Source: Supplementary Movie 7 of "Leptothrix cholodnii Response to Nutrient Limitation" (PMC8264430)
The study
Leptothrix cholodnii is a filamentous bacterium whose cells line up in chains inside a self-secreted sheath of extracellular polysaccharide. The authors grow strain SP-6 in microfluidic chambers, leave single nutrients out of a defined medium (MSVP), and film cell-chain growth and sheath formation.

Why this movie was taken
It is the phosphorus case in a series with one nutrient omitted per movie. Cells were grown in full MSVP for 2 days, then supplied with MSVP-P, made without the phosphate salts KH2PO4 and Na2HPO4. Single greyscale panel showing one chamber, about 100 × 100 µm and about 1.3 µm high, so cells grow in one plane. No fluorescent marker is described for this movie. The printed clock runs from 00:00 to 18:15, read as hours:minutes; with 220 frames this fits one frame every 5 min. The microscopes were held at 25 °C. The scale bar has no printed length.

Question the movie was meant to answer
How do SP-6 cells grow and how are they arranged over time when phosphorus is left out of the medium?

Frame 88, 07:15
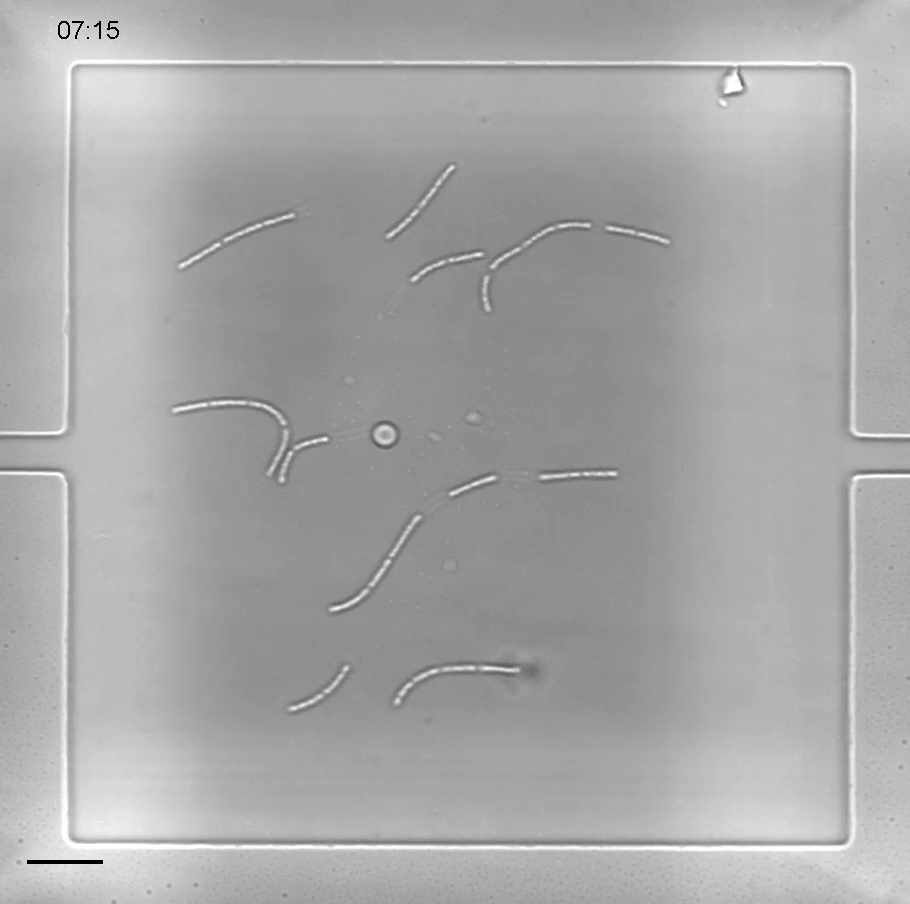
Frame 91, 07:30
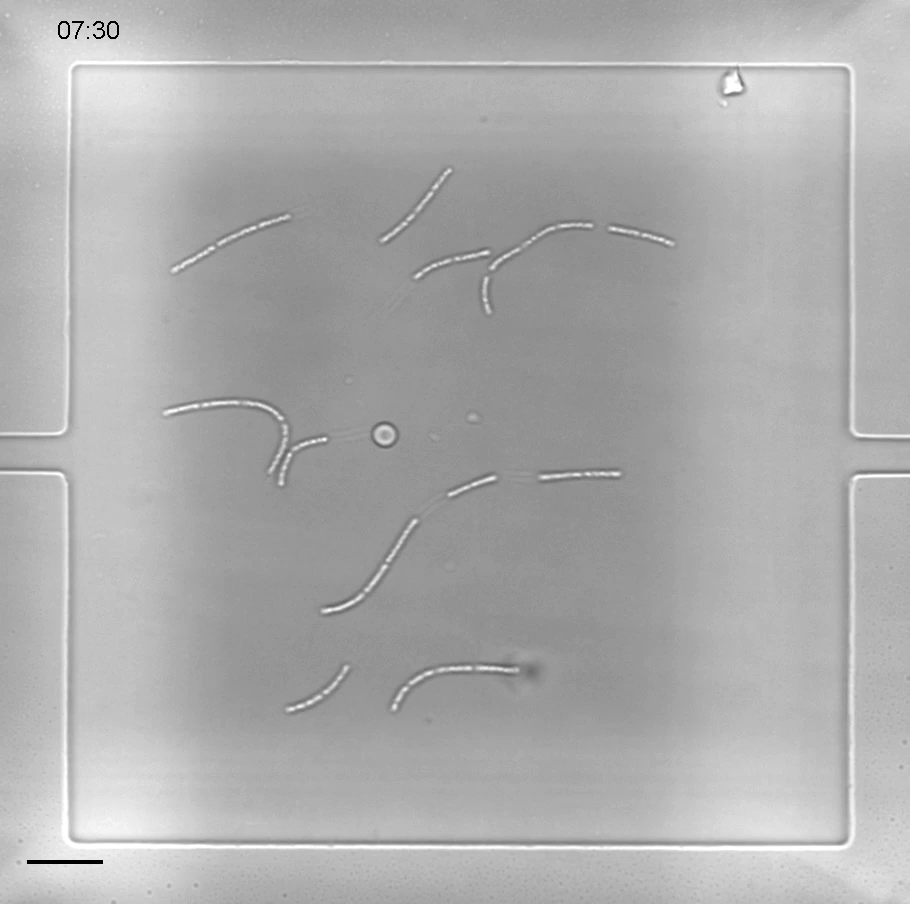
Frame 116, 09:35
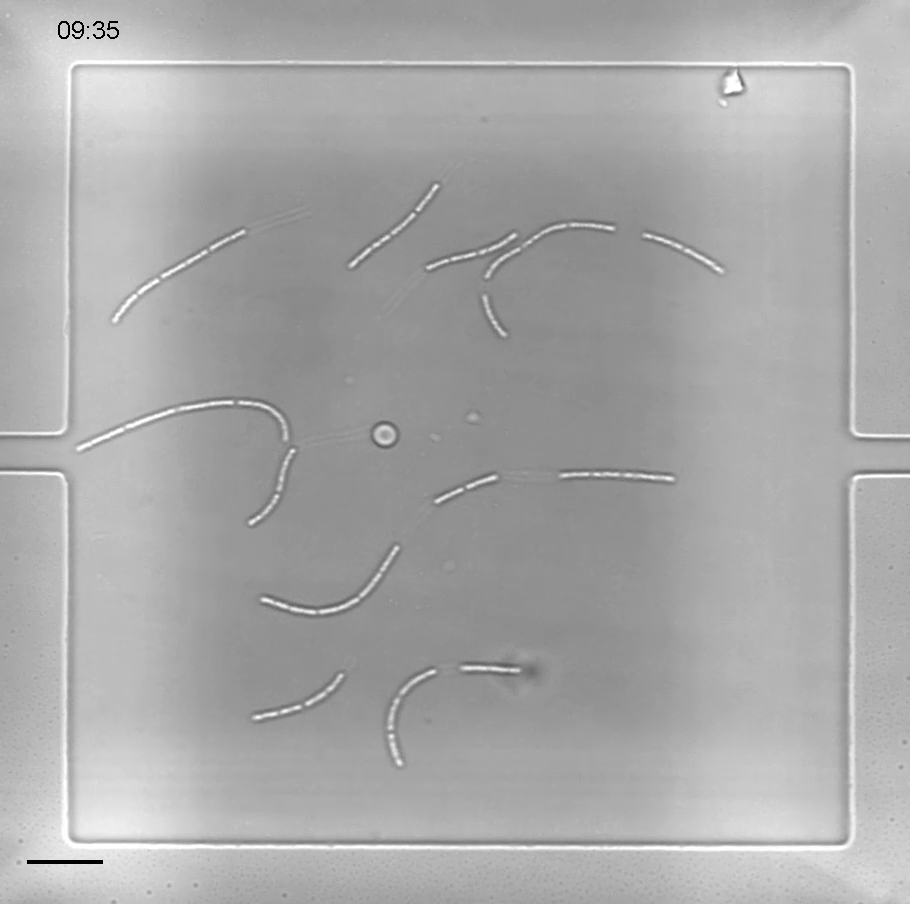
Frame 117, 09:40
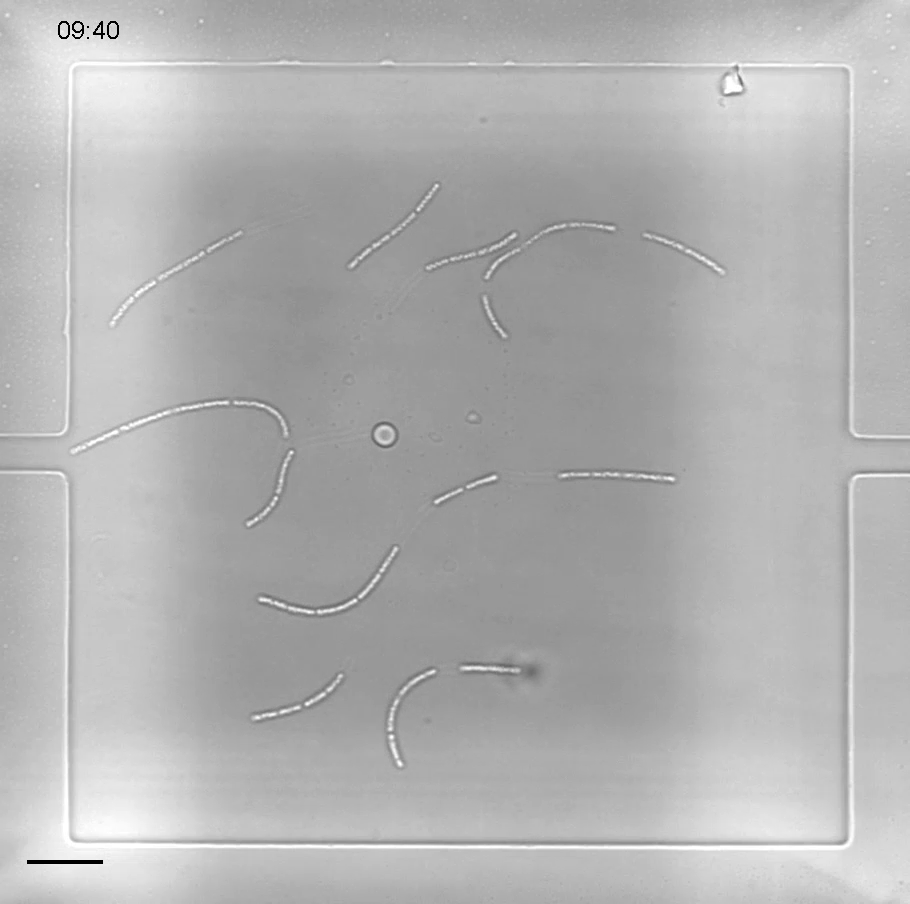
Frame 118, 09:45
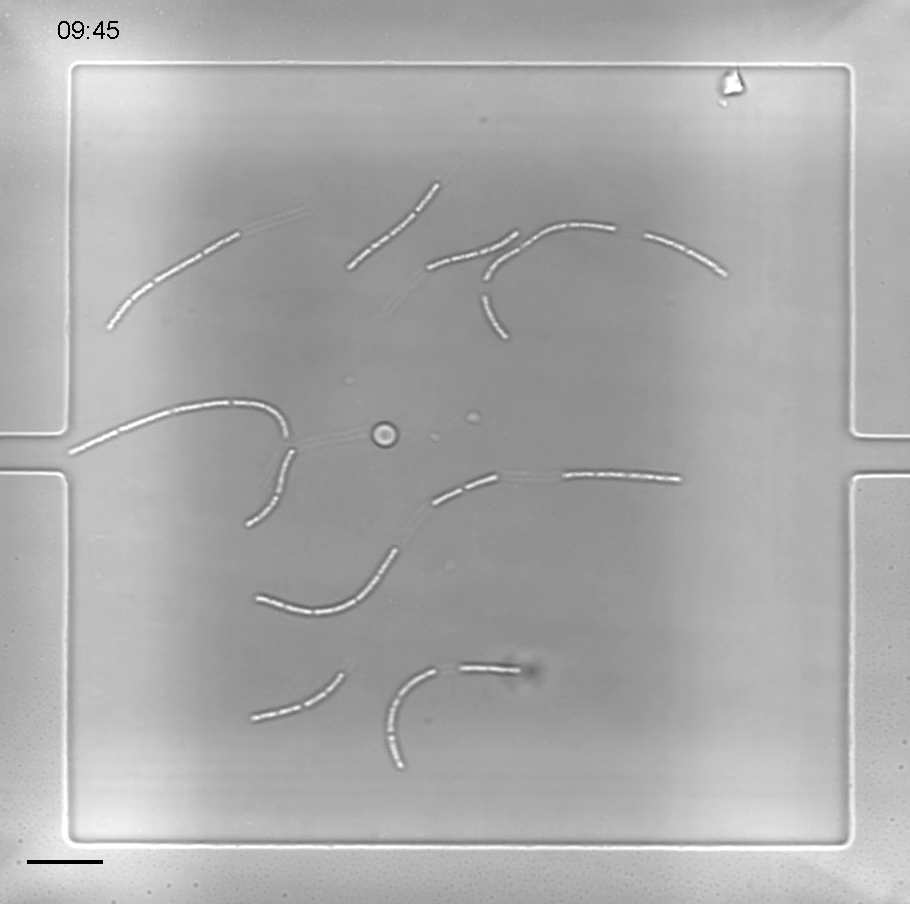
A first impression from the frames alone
Sheath track becomes longer than the cells that occupy it. Seen: faint paired walls persist where cells have left, and one empty stretch approaches 40 µm, longer than the body of the segment that left it. Empty track accumulates while cell length increases only slowly. Inference: if old walls stay stuck in place, moving cells must keep making new sheath at or behind the advancing region, so sheath per cell length rises during phosphate limitation. Established: the sheath polysaccharide is largely carbon, so its synthesis could continue when phosphorus limits biomass. Stretching of an old sheath is the alternative.

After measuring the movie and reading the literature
Bacteria leave empty, fixed sheath behind them
When phosphate is withheld, chains of this sheath-forming bacterium split and move apart, leaving stationary empty sheath between them, so that the track grows longer than the cells in it; the source paper already describes and plots this up to 12 hours.

Leptothrix cells live in a tube they secrete. In full medium the tube stays full. In this phosphate-free movie the chains break into groups that move apart, leaving faint tube between them.

What failed comes first. The reader said that an empty stretch outgrew the body that left it. In the chain cited, the gap was always shorter than the body while both could be measured (18.6 against 24.4 µm at frame 164). At the end the gap is 38 µm, but the body has run out of view and extrapolates to 35-46 µm. Growth was not especially slow: that body doubled in 5.3 h. And no test here can date secretion or weigh the sheath, so 'more sheath per cell' is untested.

What holds is that empty track builds up in 7 of 7 separate tracks in this single chamber by 8:45, with occupancy 0.67-0.80. Across the chamber, cells and track go from 42 and 43 µm to 193 and 256 µm. Later totals reach 0.56 but are biased, because cells leave through side channels. The paired walls appear only after cells arrive, at 2 of 2 clean sites.

If old tube stretched, vacated wall should slide towards the departing cells. In 8 of 8 tracks it moved by no more than 0.5 px, and an injected 3 px shift was recovered each time. Two cautions: the match was shallow in three tracks, and one weak half-window in an earlier test gave -2 px. Young wall under the cells was not tested. Fixed wall and a moving tip imply new wall at the tip; that is inference.

A phosphate-specific carbon surplus is doubtful, since walled gaps also form when carbon is omitted. Gaps occur in 3 of 3 other patchy-mode movies viewed and are absent in full medium; in slow-growing iron-poor medium they do not last. In the right-hand chain the rear also speeds up, to 5.7-5.8 µm/h, after the tip has entered the exit channel, so flow or lower drag may have enlarged that gap.

The source paper holds the core. It describes the EPS track laid by the tip cell and plots occupancy in this medium to 12 h, falling to about 80%. Its supplementary pictures for this medium (S4B, S5C, S6B) could not be opened in two attempts, so they may show still more. Leptothrix ochracea is also known to leave mostly empty sheath. What remains new is small: the wall-shift test and rough totals after 12 h. What moves the segments is open; dye pulses and a no-flow chamber would address it.

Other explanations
1. Old sheath stretches: about 7%. Predicts sliding of vacated wall; none beyond 0.5 px in 8 of 8, with the shallow peaks and the one weak -2 px half-window above as the caveats. Stretch limited to young wall remains possible.

2. Phosphate-specific carbon overflow raising sheath per cell: about 10%. Against: walled gaps also form without carbon, and the paper's minus-C and minus-P occupancy curves fall similarly. Sheath mass unmeasured.

3. Flow or lower drag in the exit channel: about 60% likely to contribute to the right-hand gap late on. Rear speed 2.0-3.0 µm/h in frames 105-185, then 5.7-5.8 in frames 185-220, after the tip entered the channel. It cannot explain the gap of 18.6 µm before entry, nor all 7 tracks by frame 106.

4. Slow growth alone: unlikely; minus Fe grows slowly without lasting gaps.

5. Lysis emptying sheath: unlikely for the right-hand gap, where intact segments separate; not traced in the other tracks.

6. Drift or optical artefact: not supported.

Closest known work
PMC8264430 (source; opened, read): nearest. Same movie, same tip-laid EPS track and same occupancy measure. Left as new: a wall-shift test in 8 tracks and rough totals after 12 h.

PMC3060100 (opened, passages only): Leptothrix ochracea sheaths are over 90% empty, left as it grows and oxidises iron. Same: sheath left behind in excess of cells. Differs: species, iron mats, no nutrient omission.

PMC5037351 (opened by word search only): one matching reference, on autolysis emptying Leptothrix sheaths. Different cause.

PMC4381217 (abstract in search only): sheaths hollowed by autolysis in OUMS1.

Kunoh et al. 2020 (cited by the source for tip growth and surface attachment): not found in the searches, not read.

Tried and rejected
A check returned nothing; repeated with a faster background. Occupancy values in a check for minus N and minus vitamins include a chamber edge or debris and are not used as numbers; full MSVP also includes about 100 µm of edge, but its overlay shows filled filaments. Gap longer than departed body: rejected as unproven. Late totals as unbiased: rejected, cells leave the area. Whole-movie extrapolation from the right-hand chain: replaced by 7 tracks. My earlier statement that over half of tip advance is whole-segment movement is kept only as 'about half' in one chain. My earlier lysis claim is narrowed to one gap.

